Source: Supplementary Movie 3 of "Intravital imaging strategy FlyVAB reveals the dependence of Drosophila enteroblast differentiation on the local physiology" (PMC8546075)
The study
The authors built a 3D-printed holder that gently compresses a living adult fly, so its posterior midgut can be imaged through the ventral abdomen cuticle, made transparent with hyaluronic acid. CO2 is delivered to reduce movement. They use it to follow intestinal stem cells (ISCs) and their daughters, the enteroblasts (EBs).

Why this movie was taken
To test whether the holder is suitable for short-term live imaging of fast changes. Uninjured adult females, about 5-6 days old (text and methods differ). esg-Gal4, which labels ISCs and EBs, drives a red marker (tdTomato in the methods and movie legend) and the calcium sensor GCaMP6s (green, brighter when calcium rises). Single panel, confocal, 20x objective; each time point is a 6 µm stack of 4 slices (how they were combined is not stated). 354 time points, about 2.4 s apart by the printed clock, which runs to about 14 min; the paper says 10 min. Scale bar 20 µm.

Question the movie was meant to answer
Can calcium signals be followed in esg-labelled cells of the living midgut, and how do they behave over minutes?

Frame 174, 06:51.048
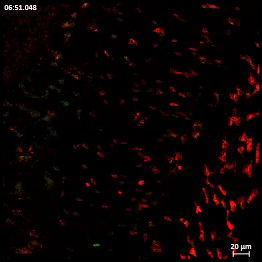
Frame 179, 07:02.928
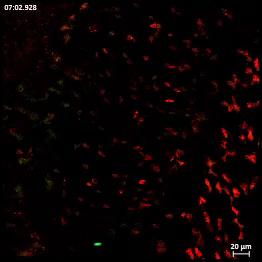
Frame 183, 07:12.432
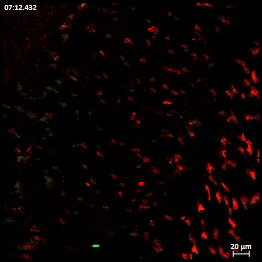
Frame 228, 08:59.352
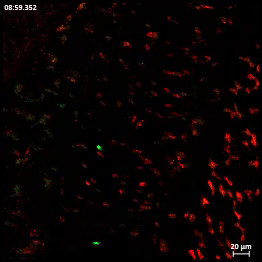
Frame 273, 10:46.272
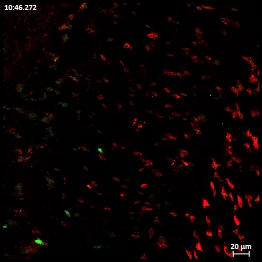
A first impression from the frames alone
Calcium activity shifts from pulses of tens of seconds to minute-scale plateaus after about 6:45. Before about 6:40, clear events (the long-active cell, the lower cell, the slender cell, the elongated pair's cell, the lower-left cluster) rise and fall within roughly 20-90 s. Afterwards three of the strongest events stay high for about 3.5 min, 2.75 min and more than 6 min. The notes record each event but not this change of regime. Known biology: a long elevation needs repeated release, sustained entry or weak SERCA/export. Inference: continuous CO2, hypoxia, falling ATP, light dose or compression could slow removal progressively, or different cell types may simply fire late. If the drift is caused by the preparation, it limits how long this setup reports normal signals. Few events and one fly, so chance is possible.

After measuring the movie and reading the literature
Long calcium signals seen early and late
In one fly, three of six late calcium events in gut progenitors lasted minutes against one of ten early ones, but that early one lasted over four minutes and calcium fell no more slowly later on, so a change of regime is not established and failing calcium removal is not supported.

The tests that would decide this, namely more flies, varied CO2 or light, and altered calcium pumps, cannot be run on these files. What follows describes one fly.

The first reader saw short pulses give way after about 6:45 to minute-long plateaus, and suspected slow failure of calcium removal. Three late events are real: the lower-edge cell stays high 268 s, the central-left cell at least 366 s to the end, the lower-left cell 188 s with gaps caused by motion. Stable red signal around the first two argues against a focus artefact.

The early half does not hold as written. The 'long-active cell' stays above baseline for 252 s from the first frame, with three re-rises, and its time in the active state matches that of the late lower-edge cell at five thresholds. Counted automatically, 1 of 10 early and 3 of 6 late events exceed two minutes. Six of those ten early events were already under way when recording began, several fading together in the first minute, so their full lengths are unknown.

Evidence against my reading should be plain. Late events are 2.2-2.7 times longer at thresholds 15 to 40 (p 0.044 to 0.092) and 3.2 times longer if the early long cell is excluded (p 0.028). At a high threshold that early cell breaks into two events of about 100 s, leaving all three unbroken long events late, although the overall difference then vanishes (p 0.56). Restricted to events whose onset was seen, p is 0.11 or more. A late bias therefore remains possible but is not established.

The mechanism fares worse. If removal were failing, falls should slow. Over 17 falls the decay constant shows no relation to time (rho 0.00); without the start-up falls it tends to shorten (rho -0.54, p 0.06). The lower-edge cell's first fall was faster than its late ones, a point the other way, and the central-left cell never falls. Removal failure is unsupported rather than excluded. Stress in single cells, cell type and normal signalling are all untested.

The paper already plots much of this. Fig. 3e shows the early three-peaked cell and two of the three long late events. The review file sets the same traces beside explant traces, and the authors note different frequency, amplitude and duration. Explant studies report shorter progenitor elevations (PMC9450890) and drug-induced rises in stem-cell calcium (PMC5451214). The figure's 10 min axis is the movie's 14 min clock compressed 1.4-fold; which is right is unknown.

Verdict: real long elevations, mostly plotted already; a regime change not established in this fly; calcium-removal failure not supported.

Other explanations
1. A true late bias in event length without slower removal (for example longer stimulation or entry as the session continues, or gut-wide change in state): about 15%. For: 3 of 6 late against 1 of 10 early. Against: c5; not significant in most cuts; one fly.
2. Progressive failure of calcium removal through CO2, hypoxia, light or compression: about 5%. For: timing; c8's first early fall is faster than its late ones. Against: no rise of decay constant with time; LL and the slender cell fall quickly late. Caveat: few late falls and c4 never falls. Decisive tests (gas, light, SERCA) cannot be run here.
3. Damage or stress in single cells, c4 above all (abrupt, flat, unrecovered): about 12%. For: form of the trace; a reviewer raised cell death. Against: c8 and LL recover; no death marker. Untested.
4. Focus, motion or display artefact: about 3%. Motion explains LL's gaps and clipping flattens its top; red near c8 and c4 is stable.
Contributing, not exclusive: several cells start bright and decay in the first minute (tau 13-25 s for c1, c3, c7, c8), which cuts off early events. Its cause (handling, CO2, laser onset) is untested. Cell-type differences cannot be tested: no fate marker in this movie.

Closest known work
PMC8546075 (opened; source) is nearest: the same movie, with the long events and the early counter-example plotted, and duration noted in the review file. Left as new: the unplotted LL event and the decay-against-time measurement, which is negative.
PMC9450890 (opened; Kim et al. 2022): ex vivo R3 progenitors oscillate at 7.1 mHz with wide elevations (20 s). Same: esg+ cell calcium events. Differs: explant, other region, no multi-minute plateau in the passages read.
PMC5451214 (opened; Xu et al. 2017): in explants paraquat slowly and continuously raises the number of high-calcium ISCs; thapsigargin raises ISC calcium. Same: ISC calcium rising under stress. Differs: drug-induced population count, not event length over time.
PMC10461974 (opened): enterocyte calcium currents in recovery; not progenitor plateaus.
Deng et al. 2015: not opened; known from the authors' reply (about one spike per 2 min) and the panel reproduced there.

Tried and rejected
Slower decay with time: no trend in 17 falls. Focus as source of c8 and c4: red stable. LL gaps as real pulses: motion. My own first event list: double counts found by peak position and removed. A first-pass p of 0.55 on on-durations used a hand list and is replaced by the automatic thresholds, which give p 0.044-0.56. Replication: impossible here. Searches on CO2 or hypoxia calcium artefacts and on sustained progenitor calcium gave no direct match.

